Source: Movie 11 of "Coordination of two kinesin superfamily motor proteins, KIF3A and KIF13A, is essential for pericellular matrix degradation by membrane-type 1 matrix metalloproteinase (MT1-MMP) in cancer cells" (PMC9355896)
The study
The authors ask which kinesins, motors that carry vesicles along microtubules, transport vesicles containing MT1-MMP, a membrane-bound enzyme that degrades extracellular matrix, in HT1080 human fibrosarcoma cells. They silence individual kinesins with siRNA and image the cells.

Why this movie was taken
It belongs to a set of four comparing non-targeting control siRNA with knockdown of KIF3A, KIF13A or KIF9. Here, cells were transfected with KIF9 siRNA, then with a plasmid for MT1-RFP (MT1-MMP fused to a red fluorescent protein). Red is MT1-RFP, the only marker shown. Cells sit on a gelatin-coated coverslip and are imaged live by confocal microscopy (Zeiss 980), one frame every 2 s; the printed clock (min:s) runs from 00:00 to 03:58. Single panel. Scale bar 20 µm.

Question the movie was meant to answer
How do MT1-RFP vesicles look and behave, and do they move between the perinuclear area and the cell periphery, when KIF9 is knocked down?

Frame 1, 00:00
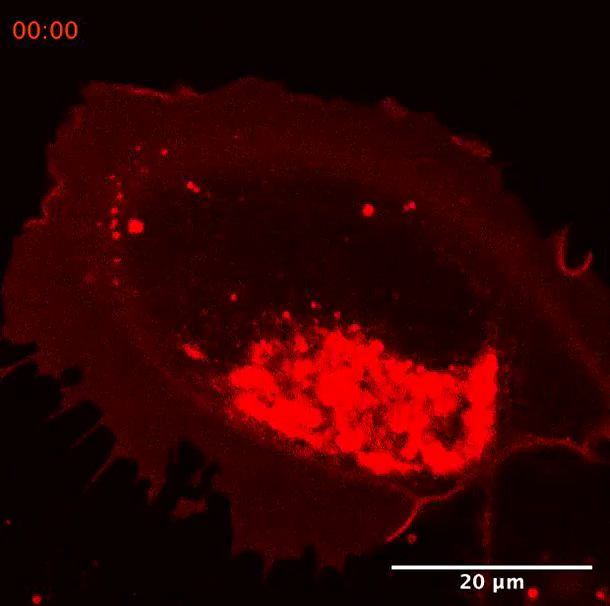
This HT1080 fibrosarcoma cell makes MT1-MMP, a transmembrane protease that must reach the surface to degrade matrix such as the gelatin beneath it. From other work, the enzyme leaves the ER through the Golgi, is endocytosed from the plasma membrane, and is partly recycled through endosomes [PMC6599030] or sent to lysosomes. In macrophages, kinesin-1 and kinesin-2 carry its vesicles outward along microtubules and dynein carries them inward [PMC10494930]. The experiment asks whether that traffic, and the vesicles' appearance, changes when KIF9 is silenced.

At the start, the cell holds most of its MT1-RFP in a dense, lobed mass about 25 µm across, inside a dim oval roughly 40 µm long. That oval is too large for a nucleus and is probably the thick cell body; the nucleus is probably its darkest, nearly vesicle-free zone beside the mass. The mass probably combines Golgi with late endosomes or lysosomes, but its signal is saturated, so compartments cannot be separated. Some MT1-RFP has evidently reached the surface, since a faint sheet extends to the cell margin and brightens at edge folds and the apparent border with a neighbour. Discrete vesicles are few: a row of small puncta and one larger body form a cluster at one end of the cell body, another large vesicle lies at the cell-body edge opposite the mass, and the outer lamella is nearly empty. This fits poor outward delivery, but overexpression could also crowd the perinuclear pool, and one still frame shows no transport.

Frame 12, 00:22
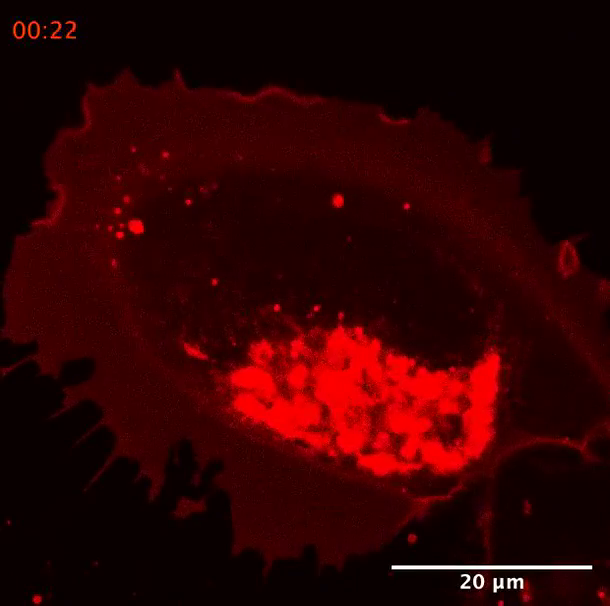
With KIF9 silenced, the cell still moves some MT1-MMP vesicles, but over short distances and in no common direction. The large vesicle at the cell-body edge opposite the mass travels about 3 µm along that edge in 22 s, roughly 0.14 µm/s. That is slower than a typical unhindered motor run, so it is probably pausing, pulled by opposing motors or obstructed. A small vesicle between the mass and the end cluster moves about 2 µm farther from the mass within 8 s, then stops. A fainter one apparently leaves the end cluster toward the mass before fading, perhaps out of focus. No vesicle visibly runs from the mass to the cell margin, and the mass keeps its shape.

The plasma membrane is livelier: ruffles and short spikes remodel the margin, one U-shaped MT1-RFP fold closes into a loop, possibly a macropinocytic cup, and a bright edge fold beside the neighbour fades. Protrusive activity therefore continues, arguing against general ill health. One cell's behaviour alone cannot assign any of this to KIF9 loss.

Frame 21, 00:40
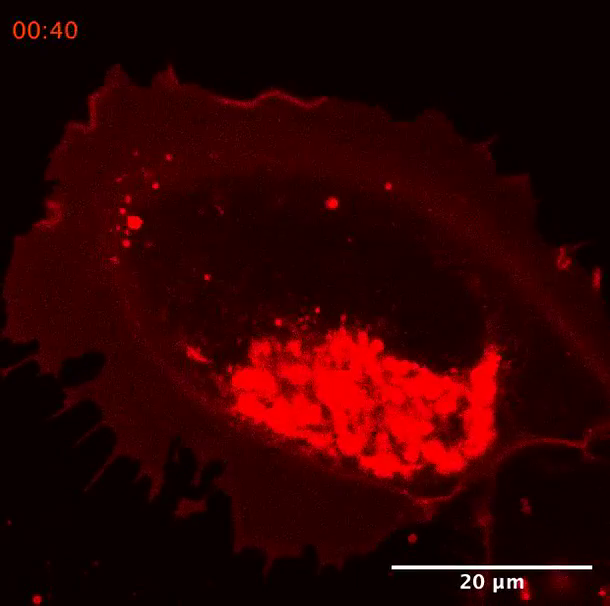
The cell moves individual MT1-MMP vesicles in bursts and pauses rather than in sustained outward runs. The clearest carrier travels about 3.6 µm along the cell-body edge and joins the end cluster. It slows midway, covers roughly 1 µm within 2 s, then nearly stops, as expected of motor-driven transport on microtubules with repeated pausing. With KIF9 silenced, some motor activity therefore persists, perhaps from other kinesins or dynein, but track polarity cannot be seen.

A smaller vesicle, lying beyond the large one, shifts about 2.7 µm, mostly early on. The large vesicle itself slows to a net 0.7 µm in 18 s. Beside the mass, one punctum moves about 1.5 µm back toward it while a few tiny ones appear, either budding off or entering focus. None reaches the margin.

The looped membrane fold collapses into a hook without visibly releasing an inward vesicle, so it was more likely a transient ruffle than a completed macropinosome.

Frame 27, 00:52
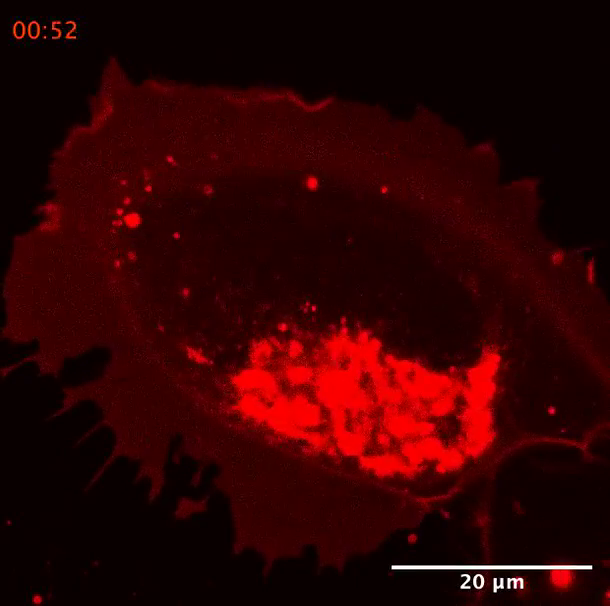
With KIF9 silenced, the cell can still carry MT1-MMP vesicles several micrometres away from the perinuclear mass. One small vesicle in the cell body between the mass and the end cluster travels about 5 µm toward the cluster in 12 s. It averages about 0.4 µm/s, alternating steps of over 1 µm per 2 s with a near-complete stop around 00:46–00:48. Such directed stop-and-go motion argues for microtubule motors rather than diffusion, but neither the motor nor the track polarity is visible.

The large vesicle also resumes, moving about 2.4 µm farther from the mass in 6 s and then nearly stopping. Its earlier slowing was therefore a pause, not permanent anchoring. Other puncta appear without a traceable path from the mass, probably entering the focal plane.

None of the tracked carriers reaches the margin, and the mass keeps its shape. The hooked membrane fold condenses into a compact spot, so internalization is possible again, though a shrinking ruffle fits equally well.

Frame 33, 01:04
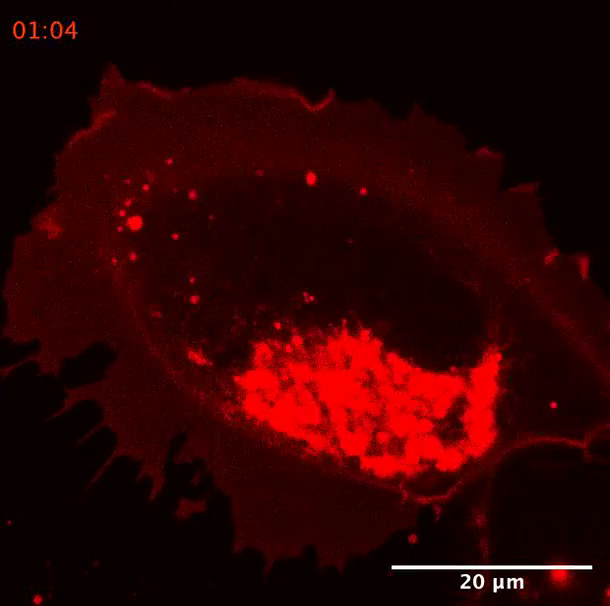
The cell keeps repositioning MT1-MMP vesicles within the cell body, in short steps rather than outward runs. At the cell-body edge opposite the mass, the small vesicle beyond the large one creeps slowly, then covers about 1.3 µm in the last 4 s, about 2 µm in all, toward the large vesicle. Another carrier heads the same way along that edge with the opposite timing: it moves about 1 µm toward the end cluster in the first 4 s, then slows. The large vesicle shifts only about 0.5 µm. One punctum between the mass and the border with the neighbour goes back and forth by about half a micrometre, as expected of opposing motors or loose tethering. With KIF9 silenced, motors evidently still engage, but long outward delivery to the margin is again not seen.

Two puncta between the mass and the end cluster brighten around 01:02, probably entering focus. The compact membrane spot at the margin reopens into a short streak, favouring a ruffle over internalization, while small spikes form at the border below the mass.

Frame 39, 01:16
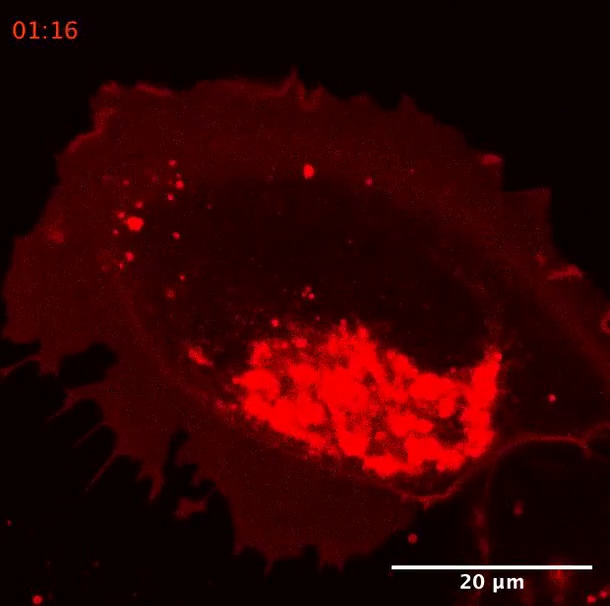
The cell keeps shuttling MT1-MMP vesicles in both directions along short local paths. Near the end cluster, one vesicle in the cell body approaches the cluster while another leaves it. Each travels roughly 2 to 2.5 µm, mostly after 01:08, and they end close together without visibly fusing. Such opposing runs suggest mixed-polarity tracks or different motors on different vesicles, not a uniform outward drive.

The small vesicle beyond the large one jumps about 1.3 µm inward from the cell-body edge within 2 s, lingers for several seconds, then drifts back toward the margin. This weakens the idea that its approach to the large vesicle was a stable directed move. Another punctum shifts about 2.5 µm away from the mass. With KIF9 silenced, transport thus remains active, but no vesicle visibly reaches the margin.

Small gaps widen between lobes of the mass, probably local compartment rearrangement or a slight focus change. At the margin, the V-shaped fold becomes spikes and a nearby lamella advances about 1 µm, so actin-driven protrusion continues.

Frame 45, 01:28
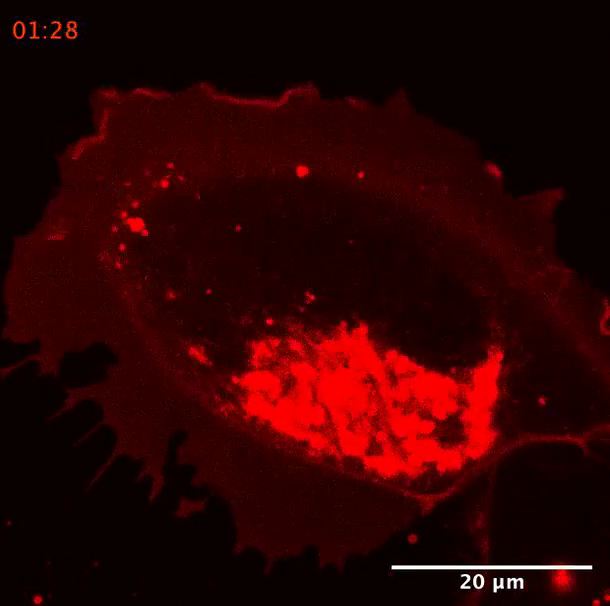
The cell still sorts MT1-MMP vesicles into and out of the end cluster, and one carrier reaches full motor speed. A vesicle in the cell body appears to step about 2.4 µm in 2 s (01:18–01:20) into the cluster. That is near 1.2 µm/s, so fast runs remain possible with KIF9 silenced, though they are brief. A cluster punctum then creeps about 2 µm to the largest body and stays against it from about 01:24, perhaps docking; fusion cannot be resolved. These two tracks pass close together, so their identities are tentative.

A new vesicle appears abruptly at 01:22 midway across the cell body and barely moves, so it probably entered focus, though a long jump between frames is possible. Another, starting beside a brighter punctum between cluster and mass, heads about 3 µm away from the cluster, half of it in the last 2 s. The small vesicle beyond the large one moves about 1 µm in 4 s, then stops. Again, no carrier visibly reaches the margin.

A gap in the mass widens early as nearby lobes draw together, supporting slow compartment rearrangement. The top spike retracts while the edge behind it thickens into a ruffle, and a corner lamella extends about 1 µm.

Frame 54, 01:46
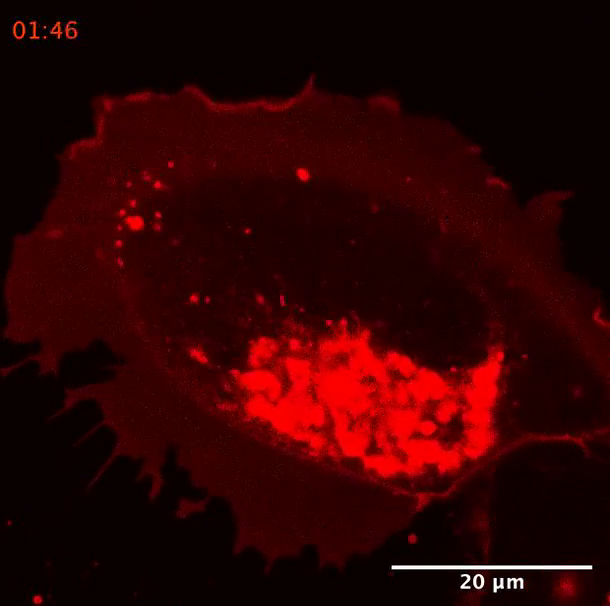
With KIF9 silenced, the cell makes its clearest inward delivery so far. A vesicle first distinct in the cell body at 01:32 runs about 5 µm toward the perinuclear mass by 01:40, averaging about 0.6 µm/s, then parks just short of it. If the mass surrounds the microtubule-organizing centre, dynein is the likely motor, but track polarity is unseen. Its origin is uncertain: it may have entered focus or separated from a neighbouring punctum that stays put.

Other carriers show the same switching between rest and motion. The small vesicle beyond the large one sits still until 01:42, then leaves the cell-body edge inward, covering 2.5 µm in 2 s and nearly 3.5 µm by 01:46, and dims. The large one barely moves. A punctum settles about 2 µm from the cluster's largest body. A trio beside the mass breaks up after 01:40, and one member runs about 2.6 µm along the mass to its edge by 01:46. No vesicle visibly reaches the margin, yet a new spike there by 01:44 shows that protrusion continues.

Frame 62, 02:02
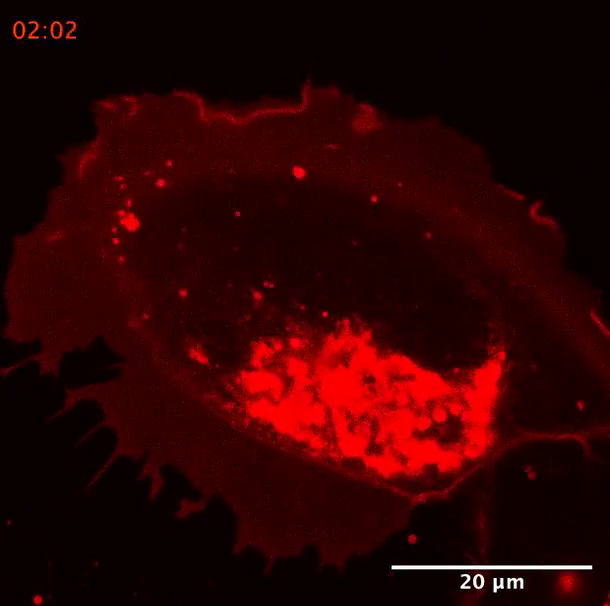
With KIF9 silenced, the cell can still send an MT1-MMP carrier into the lamella. A faint elongated carrier, first distinct just outside the cell-body edge at 01:52, runs obliquely about 4 µm by 01:56, near 1 µm/s. It then halts over 5 µm short of the margin. That speed suits a microtubule motor, probably another kinesin, but its origin and track polarity are unseen, and surface delivery is not shown.

The vesicle delivered earlier toward the mass stays parked within 0.5 µm, so that delivery holds for now. Beside it, a carrier from the former trio slowly moves about 2 µm away from the mass, so neighbouring vesicles are treated independently. A small vesicle in the cell body rests until 01:56, then covers about 2 µm in 4 s, away from the mass. The punctum that had settled 2 µm from the cluster's largest body now reaches it, leaving it more lobed: docking or fusion, unresolved.

At the margin, a pointed lamella folds back into a hooked ruffle and another ruffle forms nearby, fitting continued actin turnover.

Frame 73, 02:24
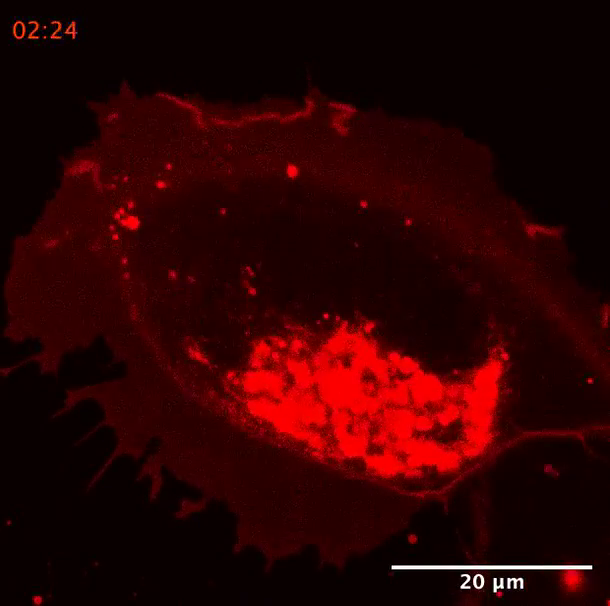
With KIF9 silenced, the cell runs at least one MT1-MMP vesicle rapidly back and forth without delivering it anywhere. The small vesicle midway across the cell body backs about 2 µm away from the mass, then apparently covers 4 µm toward it between 02:06 and 02:10, near 1 µm/s. It then returns in smaller steps and ends only about 1.5 µm from its start. This fits opposing kinesin and dynein activity, or track switching; the motors can work, but their runs cancel out.

The vesicle delivered earlier toward the mass stays parked within about 1 µm, while its neighbour from the former trio inches farther away. A vesicle nearer the end cluster rests until about 02:16, then shifts 2 µm toward the cluster and stops. Another, beyond the large vesicle, moves about 2.5 µm along the cell-body edge. The elongated carrier in the lamella stays put until about 02:14 and is lost by 02:16. Defocus or fusion could explain this, so surface delivery remains unproven.

Gaps sharpen between lobes of the mass, perhaps as compartments rearrange. Marginal ruffles keep folding, and a new spike extends near the end cluster.

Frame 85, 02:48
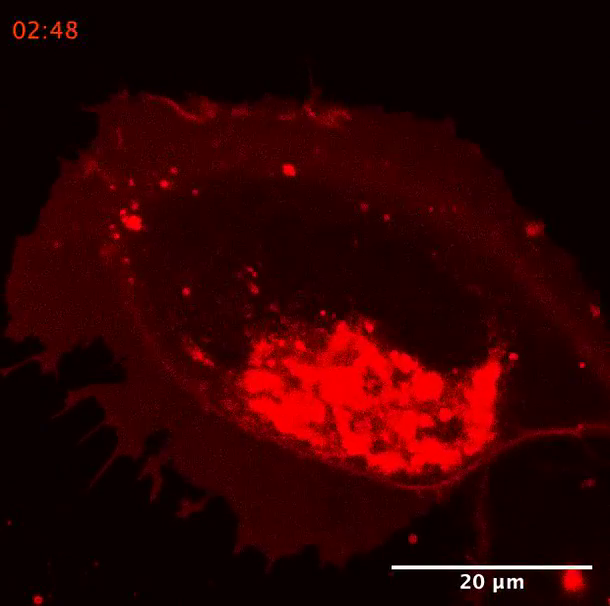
The cell again moves MT1-MMP vesicles in short, interrupted runs, this time partly toward the end cluster. With KIF9 silenced, the vesicle that had been running back and forth across the cell body now goes about 2 µm that way by 02:36 and pauses for about 8 s. By 02:48 it apparently covers another 2 µm, so its net progress is now directional, although motor and track polarity remain unseen. Another vesicle at the cell-body edge nets about 2 µm toward the large one, which barely moves.

Two puncta between mass and cluster look like one by 02:32, separate around 02:40 and merge into one again, so overlap or defocus is likelier than fusion. A punctum at the tip of the mass edges about 1 µm away, possibly detaching slowly. No vesicle visibly reaches the margin.

There, the long ruffle breaks into fragments, as expected when its actin support disassembles. A ruffle on the far side from the cluster condenses into a round body, perhaps a macropinosome, but an earlier compact spot reopened, so uptake is unproven.

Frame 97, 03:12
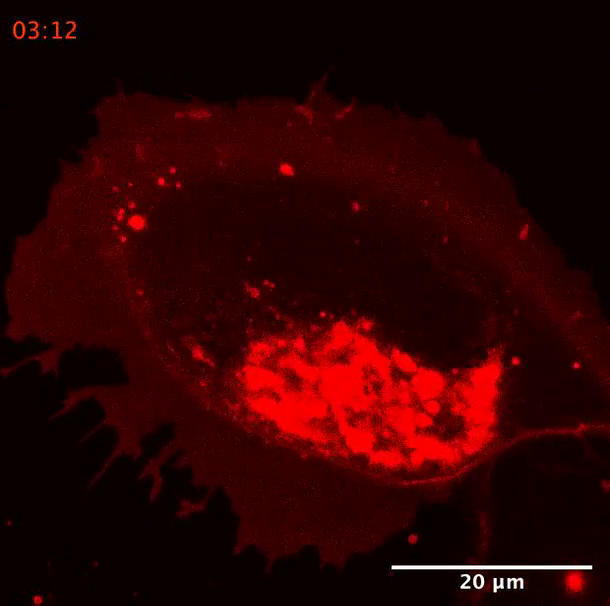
With KIF9 silenced, the cell brings some MT1-MMP vesicles together over short paths but still sends none visibly to the margin. The vesicle that had run back and forth across the cell body covers its last 2 µm by 02:52 and becomes lost among the end cluster's puncta, so its long shuttling ends in the cluster rather than at the surface. At the cell-body edge, the small vesicle nearest the large one is approached by a neighbour about 2.4 µm away. Most of that gap closes by 02:56, and the pair looks like one spot from 03:04 onward, so they may have docked or fused, or may simply overlap. A punctum near the mass rests until about 03:04, then fades, probably leaving focus, and an elongated carrier moves about 2 µm back toward the mass.

The punctum at the mass's tip now sits clear of it, so the mass has apparently released one carrier, which goes no farther. Inside the mass, a round body stays put until about 03:00, then creeps 1.5 µm toward a larger lobe, supporting slow compartment rearrangement.

The compact body at the margin reopens into a streak by 03:00, so it was more likely a folding ruffle than the macropinosome suggested earlier. Spikes at the opposite edge from the mass show protrusion continuing.

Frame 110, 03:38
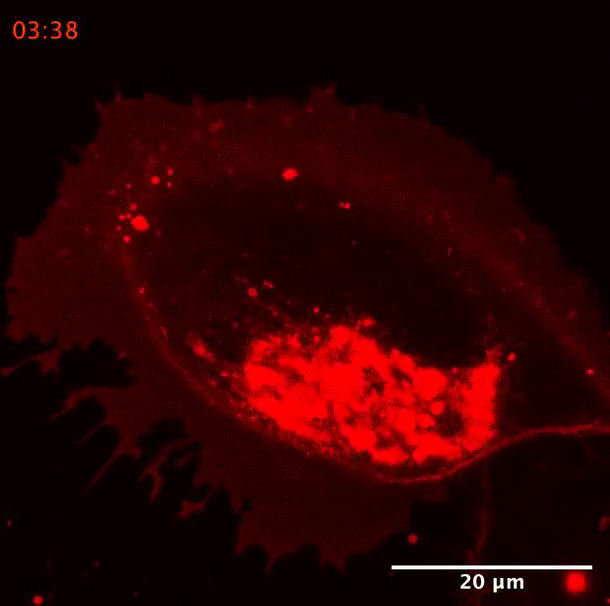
With KIF9 silenced, the cell's MT1-MMP vesicles mostly linger or reverse over short paths, as expected if motors engage only briefly or vesicles stay tethered. At the end cluster, a small vesicle moves about 1 µm away by 03:16, waits, then returns nearly 2 µm by 03:38. A punctum between the mass and the neighbour's border rests until 03:24, then moves about 1.5 µm farther from the mass. One at the mass's edge creeps only 0.7 µm away in 26 s, too slow for a free motor run. At 03:28 a bright body beside the mass joins a thin MT1-RFP tubule about 3 µm long, reaching toward the cell-body edge, which is gone 2 s later: a brief pull by a motor, or a structure crossing the focal plane. None of the carriers visibly reaches the margin.

The merged spot near the large vesicle rests until 03:30, shifts about 1 µm, then resolves into two puncta. Overlap or docking is therefore likelier than the fusion suggested earlier, though fission remains possible.

Inside the mass, the round body that had crept toward a larger lobe stays distinct from it. Several marginal ruffles fade together around 03:24, so a focus shift may mimic disassembly.

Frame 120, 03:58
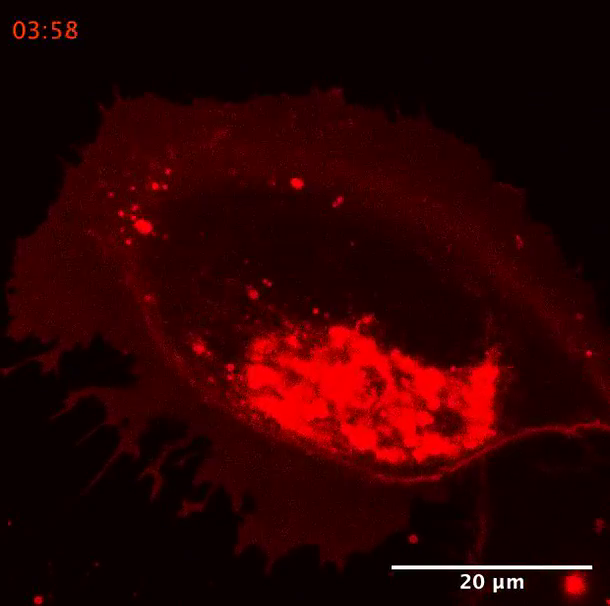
With KIF9 silenced, the cell ends as it began: most MT1-MMP stays in the perinuclear mass, and its few outlying vesicles wander locally. The two puncta near the large vesicle drift about 1.2 µm apart by 03:54, then sit against each other again at 03:58, so they are probably separate vesicles that touch or are loosely tethered, not products of fission. The large vesicle, the end cluster and a punctum beside it all creep 0.5 to 1 µm toward the middle of the cell body, suggesting slow cytoplasmic drift more than individual motor runs.

At its edge, the mass forms a thin hooked projection by 03:48, perhaps a tubule pulled out by a motor, but releases no visible carrier. A punctum at its far end slides about 1 µm along it and vanishes after 03:52, rejoining it or leaving focus. Inside, the round body finally abuts the neighbouring lobe as a gap opens; saturation hides any fusion. The vesicle delivered toward the mass two minutes earlier is still parked beside it.

Over four minutes, motors clearly worked, but no vesicle visibly reached the margin. The companion control cell grew a straight tubule about 19 µm long out of its mass, which this cell did not, but one cell of each cannot show that KIF9 loss is the reason.

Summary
MT1-MMP must reach the surface to degrade matrix. In macrophages, kinesin-1 and kinesin-2 carry its vesicles outward along microtubules, while dynein brings them inward [PMC10494930]. In this KIF9-silenced cell, most MT1-RFP stayed in a perinuclear mass, probably Golgi plus late endosomes or lysosomes, from 00:00 to 03:58. Relatively few discrete vesicles lay around the cell body and in a persistent cluster at one end of it; its darkest zone, probably the nucleus, held almost none.

These vesicles alternated rests with short runs in mixed directions. The large vesicle moved about 6 µm along the cell-body edge by 00:52, then mostly lingered. Other vesicles apparently reached 1 µm/s: one entering the cluster (01:18–01:20), one in the lamella (01:52–01:56) and one reversing within the cell body (02:06–02:10), which finally joined the cluster by 02:52. Another ran 5 µm toward the mass (01:32–01:40) and stayed parked beside it to the end. Lobes of the mass slowly rearranged. The margin ruffled, especially around 00:52 and 01:46, so the cell remained active, although its outlined area fell about 7%.

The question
The movie answers this partly. The vesicle pool is mostly perinuclear, with sparse outlying puncta; the frames at 00:00, 01:46 and 03:58 show the same overall distribution. Vesicles still move in fast but short, often reversing runs. One travelled inward nearly to the mass (01:32–01:40), and one moved about 4 µm through the lamella (01:52–01:56) before stopping short of the margin. No complete trip between the mass and the margin was seen, though one focal plane and 2 s sampling could miss some.

The companion control cell also keeps a dense perinuclear mass and few puncta, so these features alone do not mark KIF9 loss. It differs in growing straight MT1-RFP tubules out of its mass: from about 03:22 the longest extends to roughly 19 µm by 03:56, near 0.4 µm/s, toward a pointed part of the cell. The KIF9-silenced cell shows no such tubule, only a 3 µm one visible at 03:28. With one cell each, and tubules rare even in the control, this is a lead, not proof. siRNA efficiency and overexpression are not visible here.

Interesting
The vesicle cluster at the end of the cell body persists while individual members come and go. It could be a local recycling or docking station, or simply vesicles crowded at the cell-body edge. Its persistence is clear; its function is a guess. Labelled microtubules, Rab7, Rab11 and LAMP1 would help distinguish these, with photoactivated MT1-MMP to follow exchange.

Gaps and dark-centred, ring-like profiles become clearer within the mass by 02:48. They could be enlarged endosomes or lysosomes with MT1-MMP in their limiting membrane, or spaces between lobes. I am moderately sure of the rearrangement, less of the rings. Lower exposure, super-resolution, z-stacks and a lumenal dye would test this.

From about 02:40, a faint straight file of MT1-RFP signal a few micrometres long points from the mass toward the parked vesicle. It could be a short tubule or vesicles lined up on a microtubule bundle. The file is fairly clear, its nature uncertain; labelled microtubules would separate these.

The apparent border with the neighbour smooths and shifts roughly 1 to 2 µm toward the mass, while its bright MT1-RFP line persists. The contact may be remodelling under tension, with MT1-MMP enriched there or membranes merely overlapping. The shift is fairly certain, enrichment uncertain. A general membrane marker, a cadherin label and myosin inhibition could separate these.

